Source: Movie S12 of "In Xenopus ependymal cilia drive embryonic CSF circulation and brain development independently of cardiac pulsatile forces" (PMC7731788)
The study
The authors use optical coherence tomography (OCT), a label-free cross-sectional imaging method, in live Xenopus tropicalis embryos and tadpoles to follow the brain ventricles and the cerebrospinal fluid (CSF) inside them. They test which forces act on CSF movement. Particles naturally suspended in the CSF make its movement visible.

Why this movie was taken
To look at body movement as a possible influence on CSF flow. There are three panels. Left (labelled): a freely swimming stage 46 tadpole. Middle (labelled): a partially immobilized stage 46 tadpole whose tail remains free. Both are grayscale views without fluorescent markers. Right: grayscale OCT recorded from the partially immobilized tadpole during free tail movements; brightness is the OCT signal, scale bars 50 µm. No drug or genetic treatment is mentioned. The caption gives 30 fps; no clock is printed, and the exact OCT plane is not stated.

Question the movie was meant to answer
How does the tadpole move when free and when partially held, and does CSF movement in the brain change while the tail moves?

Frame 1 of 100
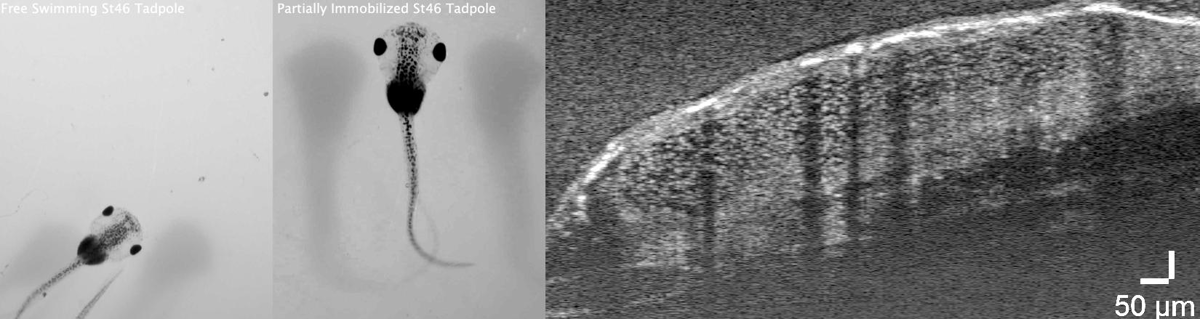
The system is the tadpole's CSF-filled brain ventricles, together with the neuromuscular machinery of the tail that could disturb them. In Xenopus, beating ependymal cilia drive several separate ventricular flow fields [PMC6470164]; in zebrafish larvae the heartbeat contributes to CSF movement [PMC4915066]. Body movement is a further candidate: spinal circuits contract left and right tail muscles alternately, and the bending might squeeze or shake CSF all the way to the head. Holding the body while freeing the tail lets OCT test this without losing the brain from view.

Both tadpoles have pigmented eyes, melanophores dotted over the head and a dark abdomen. The tail tip of another tadpole also enters the free-swimming field. The restrained animal's tail curves sharply near its tip, with a faint second contour suggesting motion, so holding the body has not abolished motor output.

In OCT, the skin forms a bright surface sloping toward the snout. The coarse bright grains on a darker background just beneath it are probably particles suspended in the CSF, filling a chain of ventricles from forebrain to hindbrain, as in the study's other stage 46 recordings. The finer, brighter material below is brain tissue, crossed by shadows probably cast by melanophores. One frame cannot show flow.

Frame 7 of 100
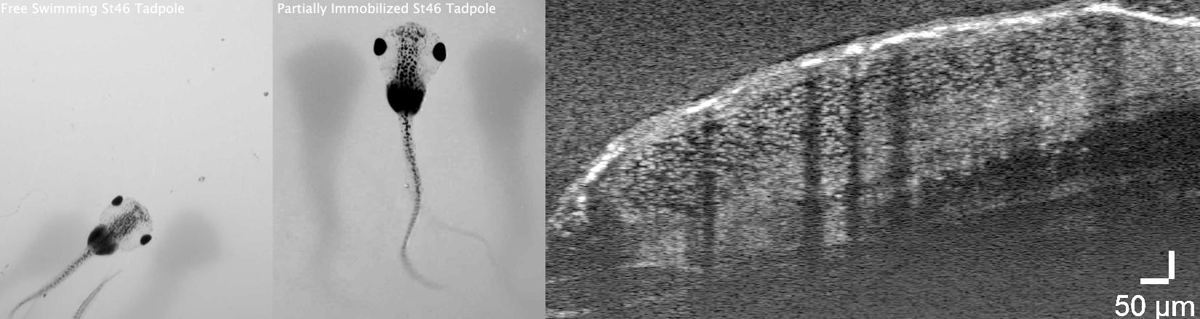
Both tadpoles are running rhythmic swimming output, most of it expressed in the end of the tail. In the restrained animal, the distal tail bends to one side and then the other nearly every frame, as expected if left and right axial muscles contract alternately and the thin tip swings widest; one wider stroke deflects the tail from nearer its base. At the stated 30 fps the beat is close to the sampling limit, so its frequency cannot be read. The free tadpole advances about 0.3 of its eye spacing with little yaw, while the other tadpole's tail tip beside it also flexes.

Meanwhile the CSF is moving. In the hindbrain ventricle, particles stream tailward along the floor at roughly 90 µm/s, rise at the caudal end and return rostrally under the roof: a closed circulation, like the posterior hindbrain flow field described in other Xenopus tadpoles [PMC6470164]. In the midbrain region a slower ventral stream also runs tailward, its dorsal counterpart is almost still, and particles in the forebrain chamber hardly drift. The brain tissue and skin hold their positions, so this is fluid motion rather than head shake. The one-way circulation fits ciliary driving better than back-and-forth pumping by the tail, but no cilia are seen.

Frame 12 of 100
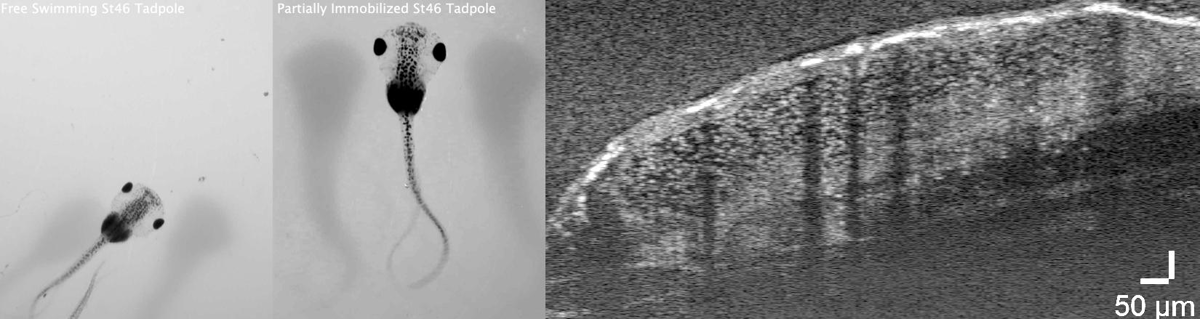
Both tadpoles keep swimming, and the hindbrain CSF keeps circulating in the same sense. In the restrained animal, the tail bows strongly to one side halfway along while its tip hooks back the other way. More than one bend along the tail suggests a wave travelling tailward, as spinal circuits in *Xenopus* tadpoles are known to produce by activating caudal segments slightly after rostral ones. The faint second contour nearly mirrors the tail, so it is more likely an earlier beat phase blended into the same frame than a shadow.

The free tadpole's tail drives it forward by about 0.4 of its eye spacing while its head turns about 5° to its left, and its path lies left of its head axis. Its thrust is therefore probably not perfectly balanced, or it is steering.

In OCT, CSF particles still run tailward along the hindbrain floor, at roughly 70 µm/s, and back rostrally beneath the roof. The dorsal midbrain stream, almost still before, now drifts rostrally at around 15 µm/s. No direction reverses with the tail strokes, and the brain tissue and skin stay in place, so tail forces are neither deforming the tissue nor sloshing this fluid back and forth.

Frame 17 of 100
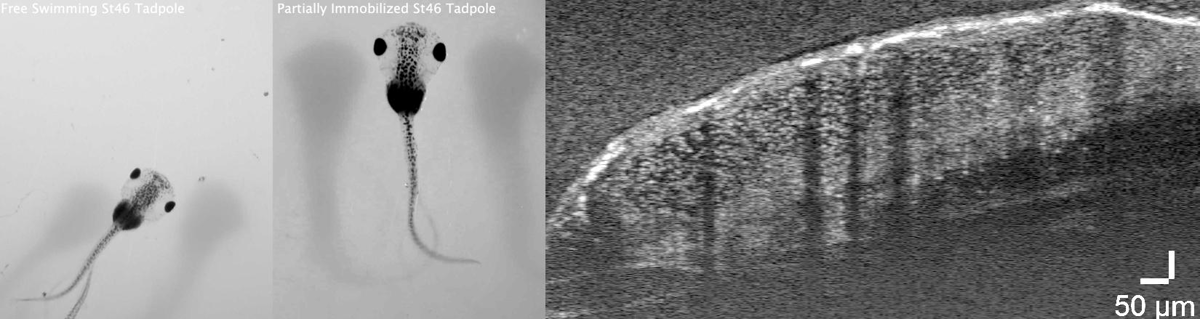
The restrained tadpole's swimming rhythm continues without a pause. Its tail flips between side-curved and S-shaped postures almost every frame, and ends this interval nearly straight down to a sharp distal bend that throws the tip out sideways. The bend sits at a different level along the tail from one moment to the next, which fits a tailward wave of muscle contraction. However, sampling this coarse cannot show one bend actually travelling.

The free tadpole advances about 0.4 of its eye spacing and its head turns another 5° to its left, adding to the previous turn. Recoil from single strokes should cancel, so accumulation favours gentle steering, unequal left and right drive, or a current.

In the OCT plane, CSF particles in the hindbrain ventricle keep streaming tailward along the floor at roughly 75 µm/s and returning under the roof, while the midbrain's ventral stream feeds tailward more slowly. The circulation neither pauses nor reverses through these strokes, and the surrounding tissue stays in register. The restraint isolates the head well, and whatever pressure the bending trunk produces does not visibly redirect the hindbrain CSF.

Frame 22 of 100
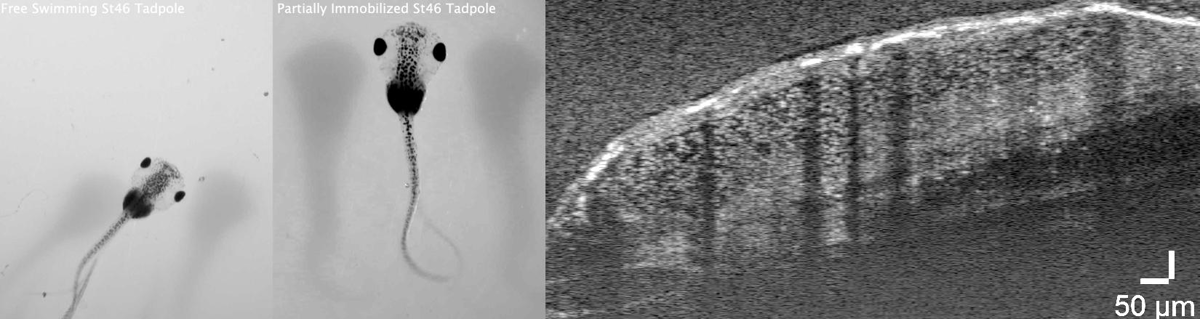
The swimming circuit in the restrained tadpole is still cycling. Its tail tip swings to one side, to the other and back over single frames, while the tail base, trunk and head stay put. The near-loop at the end of its tail probably combines two beat phases blended into one frame, so it should not be taken as the true curvature.

The free tadpole's tail drives it forward along its own head axis by roughly a third of its eye spacing, with almost no net rotation. It keeps its new heading instead of turning back, so the earlier leftward turn was a real change of course and not stroke recoil alone; it has simply paused.

In OCT, the skin and brain tissue remain aligned through these beats while the hindbrain CSF circulates past them, tailward along the floor at roughly 75 µm/s and rostrally beneath the roof. The dorsal midbrain stream runs rostrally faster than before, at around 25 µm/s, opposite to the ventral stream below it. Opposed streams within one chamber point to drive from its walls, as beating cilia would give, more than to the whole fluid column being pushed by the tail.

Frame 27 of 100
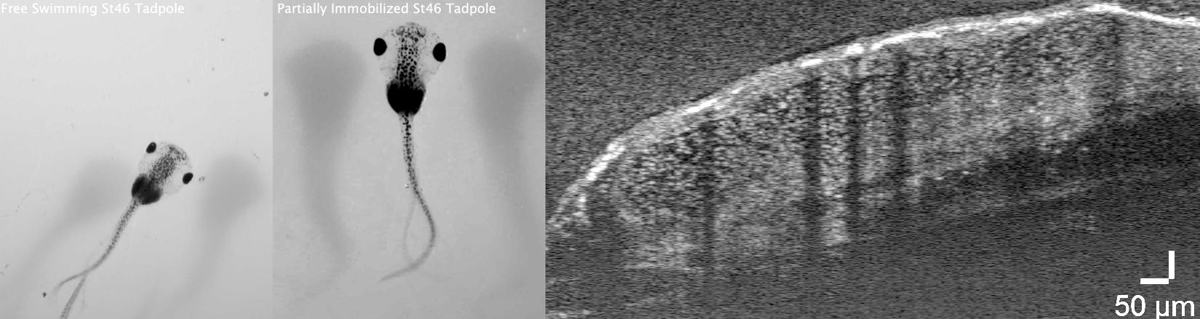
The restrained tadpole's swimming rhythm is now regular enough to see its cycle: the tail tip alternates sides frame by frame, and after four frames it returns to nearly the same posture, a distal near-loop followed by an S-bend. That repeatability fits a stable left-right spinal rhythm, but with sampling this coarse four frames need not be one true beat.

The free tadpole advances a little over a third of its eye spacing while its head turns about 5° to its left, mostly early on. It also moves leftward of its head axis. The resumed turn makes stroke recoil alone an unlikely cause; steering, unequal thrust or water drift are possible.

In OCT, the skin and brain tissue stay put, and the CSF between them keeps its pattern: tailward along the hindbrain floor at roughly 90 µm/s, up at the caudal end and back under the roof. In the midbrain region the ventral stream runs tailward and the dorsal one rostrally, both several times slower. In other Xenopus tadpoles the hindbrain likewise holds the fastest flow and the forebrain the slowest [PMC6470164], so this regional ranking looks normal despite the beating tail.

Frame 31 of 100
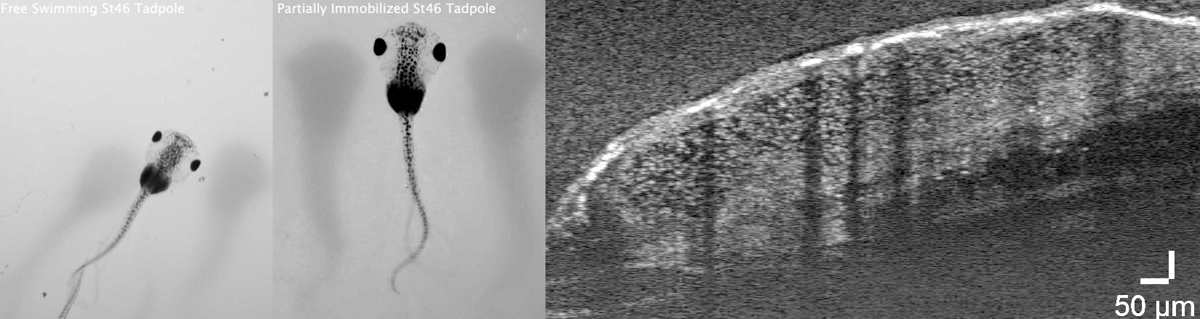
The restrained tadpole's spinal rhythm keeps driving its tail, but the cycle is not exact. The tip swings far out to one side, hooks back across the midline, curls outward again and ends in another S-bend, resembling the posture four frames earlier but narrower. The faint second tail closely matches the preceding frame's posture, so it is residue of that earlier phase; near-loops should be discounted accordingly.

The free tadpole's tail drives it forward by just under a third of its eye spacing, about twice as far in the last step as in each earlier one, while its head turns roughly 3° further left. Such double steps have come about every fifth frame, which is more like a regularly dropped frame than a thrust burst. Nearby specks stay fixed; if suspended, they argue against water drift and favour steering or unequal drive.

In OCT, CSF particles continue tailward along the hindbrain floor at roughly 85 µm/s and return above, without the double steps seen in the swimming panels. The midbrain ventral stream is also steady, while the dorsal stream has slowed to a few µm/s. Skin and tissue remain in register, so head isolation and continuing CSF flow are both shown.

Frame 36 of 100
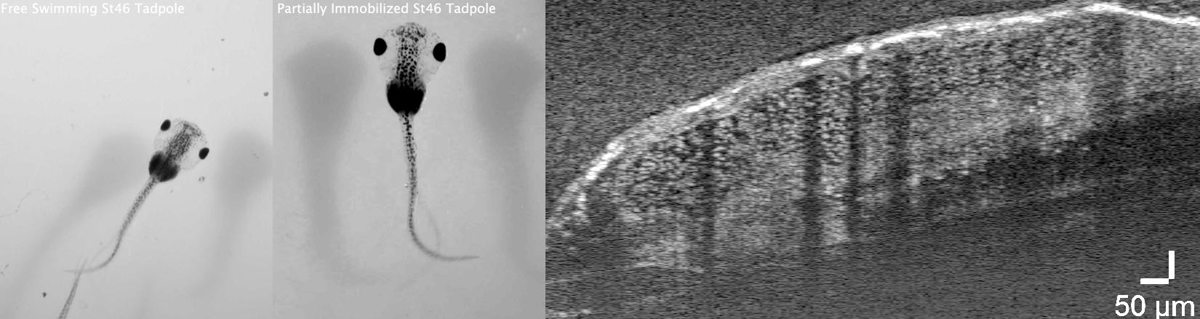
The free tadpole's left-right strokes now give almost straight propulsion: its tail drives it along its own head axis by about 0.3 of its eye spacing, with no lasting turn. Its head rocks by only about 2°, near the measurement limit but roughly in step with the side to which its tail swings, as expected from stroke recoil. It holds the leftward heading it has gained, and a speck beside the head stays put.

The restrained tadpole's motor output also persists. Its tail alternates between broad sweeps and S-bends, then keeps its tip on one side for two frames, ending with the distal third nearly perpendicular to the trunk. The free animal takes its double step between those same two frames, so a missing frame explains both better than a change in the motor pattern.

Through this large bend, CSF particles keep streaming tailward along the hindbrain floor at roughly 90 µm/s and returning rostrally beneath the roof, and the skin and tissue stay in register. Neither the direction nor the speed of the hindbrain circulation changes noticeably, so strong distal bending need not push CSF in the head.

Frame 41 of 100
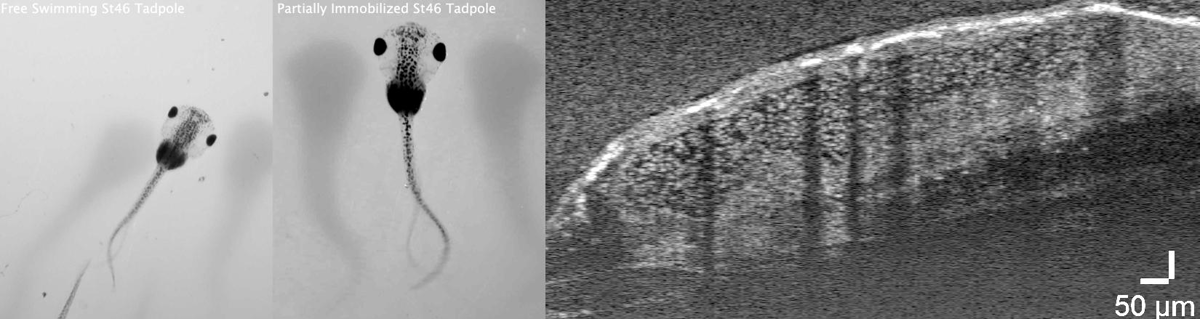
The spinal rhythm in both tadpoles continues without a pause, and the free animal's tail again turns it into nearly straight propulsion. That tadpole advances about 0.3 of its eye spacing with no lasting head rotation. Its last step is the longest and coincides with two same-side postures of the restrained tail, so a frame missing from both panels is likelier than a thrust burst.

In the restrained tadpole, every second posture looks like a slightly later version of one stroke: the tip first points far outward, then curls round, then hooks back beneath a bowed tail. The S-bends between them narrow. This looks like stroboscopic sampling, with two frames nearly matching a whole number of beats, so apparent four-frame cycles are sampling effects rather than changes in the motor pattern.

In OCT, the hindbrain CSF keeps circulating at roughly 90 µm/s along the floor. Particles in the midbrain region move tailward ventrally at about 30 µm/s and rostrally above, turning between the two streams as a slow vortex like the midbrain flow field known in this species [PMC6470164]. Skin and tissue stay in register, and none of these streams flips direction with successive strokes.

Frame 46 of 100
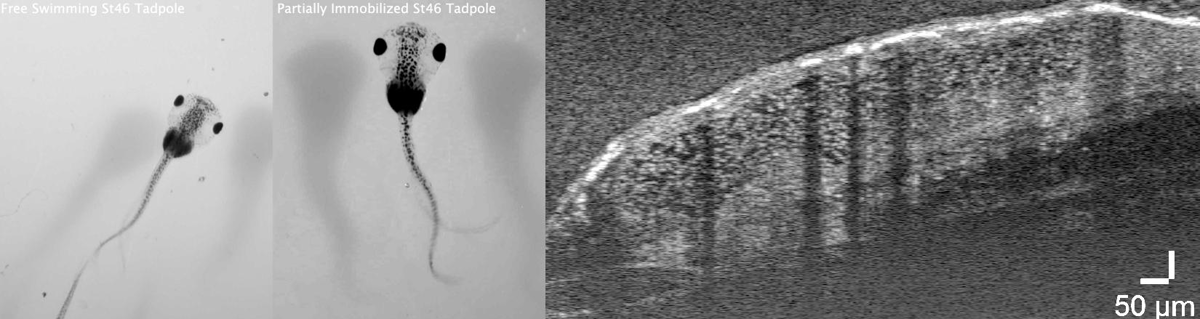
The restrained tadpole's spinal rhythm persists, and its tail repeats the apparent slow stroke on alternate frames: the tip points outward, then curls round, and finally bends back below an S-curved tail. That repeat supports stroboscopic sampling of a fairly regular beat. The widest bow comes one frame before the end and sits beside another same-side posture; the free animal takes a double step at that moment, which fits a missing frame. The bow itself is still unusually wide, so stroke amplitude may also vary.

The free tadpole's tail carries it forward by about 0.3 of its eye spacing with little lasting rotation and a slight leftward drift. Its head again rocks by 2–3°, turning toward whichever side the tail swings, which supports stroke recoil for these small movements.

Holding the body removes that rocking: skin and brain tissue stay in register in OCT even through the widest sweep. The hindbrain CSF keeps running tailward along its floor at nearly the same speed, and the midbrain ventral stream also continues. The dorsal midbrain stream weakens toward the end of the interval. If body bending pushed CSF strongly, this wide stroke should have been a good moment to see it, although the panels may not be synchronous.

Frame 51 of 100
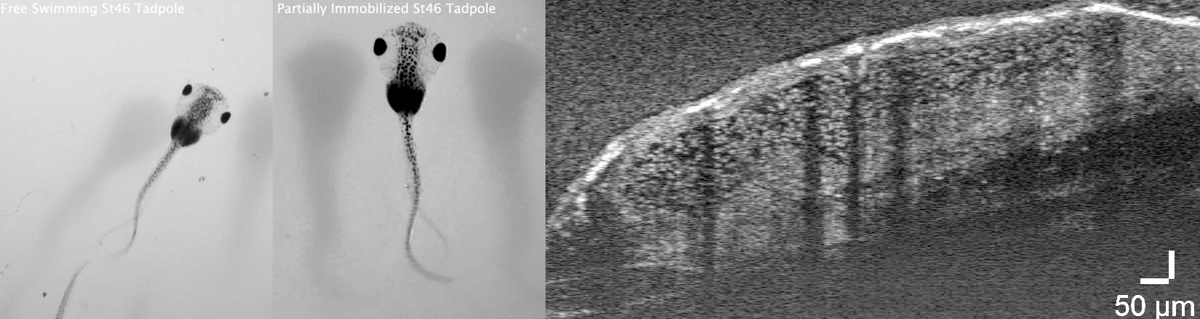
The dorsal midbrain CSF stream has stalled: particles that had been drifting rostrally hover and slip slightly tailward, at roughly 10 µm/s, while the ventral midbrain stream and the hindbrain circulation continue at their usual speeds. The skin and tissue stay in place, so this is a local change in the fluid. It lasts many frames, far longer than one tail stroke, and its cause is not shown; slow pressure changes, the heartbeat or particles crossing the plane are possible.

The spinal rhythm continues in both tadpoles. The free animal's tail shows an approximate four-frame repeat: its tip points out to one side, swings down and hooks back, then returns to nearly its starting phases. The same repeat in an unheld animal suggests that it reflects the beat and its sampling more than the restraint. Its strokes carry it along its head axis by just over a quarter of its eye spacing, and its head rocks 2–3° and nearly regains its heading, consistent with recoil.

The restrained tail bends nearly perpendicular to the trunk, then shows two adjacent frames on the same side. The free animal does so too, with a longer step, so the break in alternation is again probably a missing frame.

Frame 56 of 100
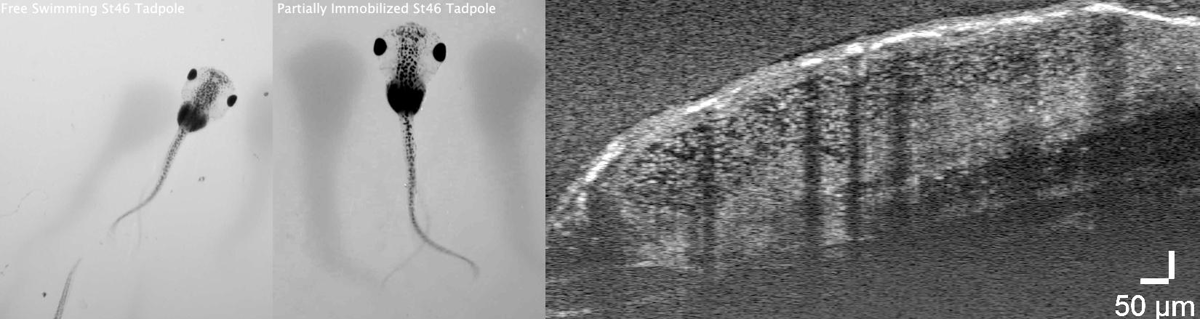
The spinal swimming rhythm continues in both tadpoles, and its irregularities look like timing rather than motor output. The restrained tail swings its tip from side to side, then holds one side for two frames before sweeping wide to the other. Between those same two frames, the free tadpole advances about twice its usual step. Because the animals' motor circuits are independent, an extra skipped interval across the composite explains both better than a thrust burst or a missed beat.

Its strokes carry the free tadpole by over a third of its eye spacing, somewhat leftward of its head axis, while the head ends about 3° left. Fixed specks argue against bulk water drift if they are suspended.

In OCT, the dorsal midbrain stream remains stalled or slips slightly tailward, whereas the ventral midbrain stream still runs tailward and the hindbrain floor stream keeps its roughly 85 µm/s. Skin and tissue stay in register. Since the tail was beating before and during the stall alike, beating alone does not explain it. A disturbance confined to one stream also argues against a pressure pulse shared by the whole ventricular system.

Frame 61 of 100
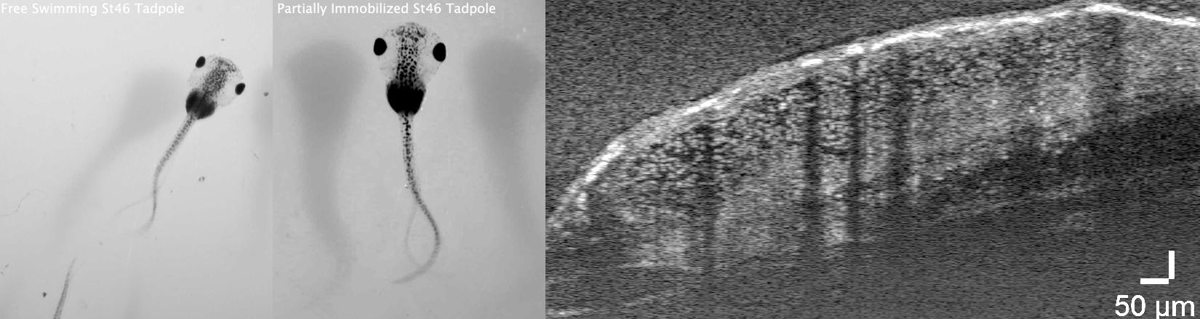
The spinal swimming rhythm continues in both tadpoles, and this interval strengthens the case that its apparent irregularities are timing effects. Both tails alternate sides, then show two consecutive frames on the same side at the same moment, just when the free animal takes its longest step. Two independent motor circuits would rarely falter together, so a skipped interval in the composite is more likely than a missed beat. The free tail again returns to nearly the same posture after four frames.

Its strokes carry the free tadpole along its head axis by about 0.3 of its eye spacing. Its head rocks only about 2° and ends near its starting heading, so left-right thrust looks balanced over this stretch.

The restrained tadpole's tail ends broadly bowed with its tip curled back, yet in OCT the skin and brain tissue stay in register and the hindbrain circulation runs on at roughly 95 µm/s along the floor. The stall in the dorsal midbrain stream is ending: its particles, which had hovered, begin to move rostrally again. This recovery develops over several frames without any visible change in tail beating.

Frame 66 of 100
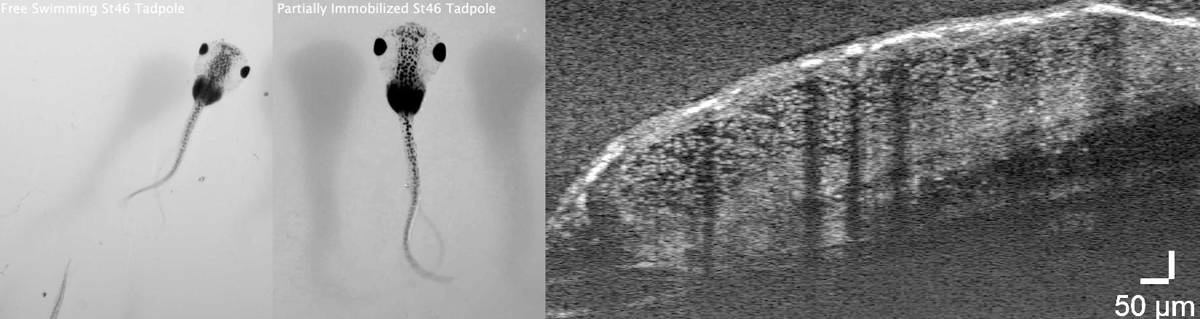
The dorsal midbrain CSF surges rostrally at roughly 30 µm/s, its fastest so far, directly after its stall, while the hindbrain floor stream runs at its usual speed and the ventral midbrain stream stays tailward. Skin and tissue remain in register, so the surge is fluid movement within one chamber. The tail rhythm shows no matching change, which favours a cause other than the strokes, such as a slow pressure fluctuation; this is a guess.

The spinal rhythm in both tadpoles continues. Each tail mostly alternates sides, then keeps a similar posture for two frames midway through the interval, just when the free animal takes its longest step. A skipped interval explains all three together.

The free tadpole's strokes carry it forward by about a third of its eye spacing, somewhat left of its head axis. Its head turns roughly 5° left, mostly early, and does not return to its starting heading. That exceeds the usual recoil and revives gentle steering or unequal thrust; nearby specks stay put, arguing against water drift if they are suspended.

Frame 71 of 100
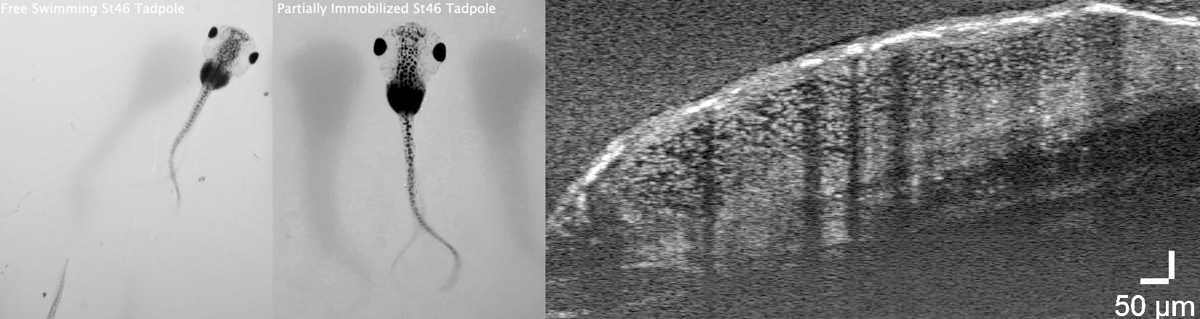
The spinal swimming rhythm continues in both tadpoles, and one apparent pause has direct evidence of a sampling cause. Both tails show a same-side pair of postures at one moment, when the free animal also takes its longest step. The faint second tail in the later posture lies on the opposite side, so it does not match the posture just before. It is probably residue of an undisplayed opposite stroke. A skipped interval therefore fits this step better than uneven thrust.

The free tadpole's strokes carry it straight along its head axis by about 0.4 of its eye spacing. Its head ends roughly 3° to the right, mostly in the last step and within its usual recoil, so the leftward turn pauses without being undone.

In the restrained animal, the dorsal midbrain CSF still runs rostrally but is slowing after its surge, and the ventral midbrain stream continues tailward. Hindbrain CSF keeps circulating, at roughly 80 µm/s along the floor, with the return flow beneath the roof. Skin and brain tissue stay in register. The surge thus fades while the tail keeps beating as before, so it does not look like a response to single strokes.

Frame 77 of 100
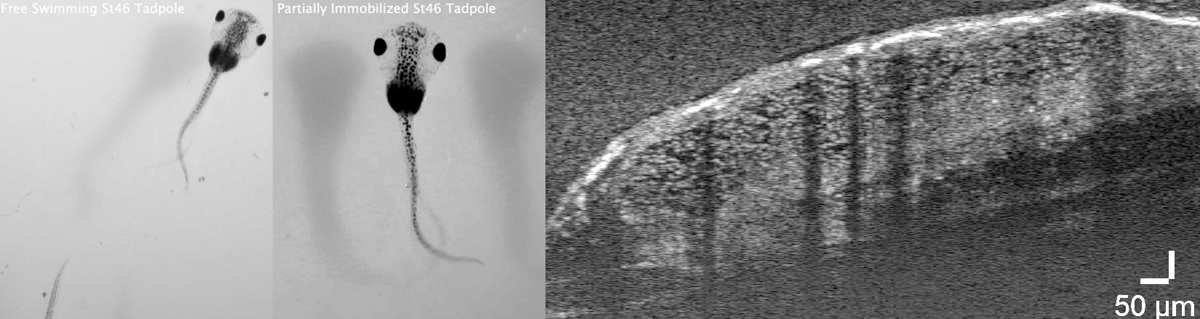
The spinal swimming rhythm continues in both tadpoles, and its one apparent hesitation again looks like sampling. Both tails bend to the same side in two consecutive frames at the same moment, just as the free animal takes its longest step. In the second of these frames, the faint residual tail lies on the opposite side, so each animal probably made an opposite stroke that was not displayed.

The free tadpole's strokes carry it forward by about 0.4 of its eye spacing, with little net head rotation but slightly left of its head axis. This leftward slip has recurred without a sustained turn, so a small left-right thrust imbalance is possible, although the angle is close to measurement error.

The restrained tail ends with its tip flung almost perpendicular to the trunk, while the head stays still and the OCT skin and tissue remain in register. Hindbrain CSF runs on at roughly 95 µm/s along the floor and turns back under the roof as before. The dorsal midbrain stream is slow again, while the ventral one runs tailward at around 25 µm/s. Even a strong stroke is therefore accompanied by no visible reversal of the hindbrain circulation, though the panels may not be synchronous.

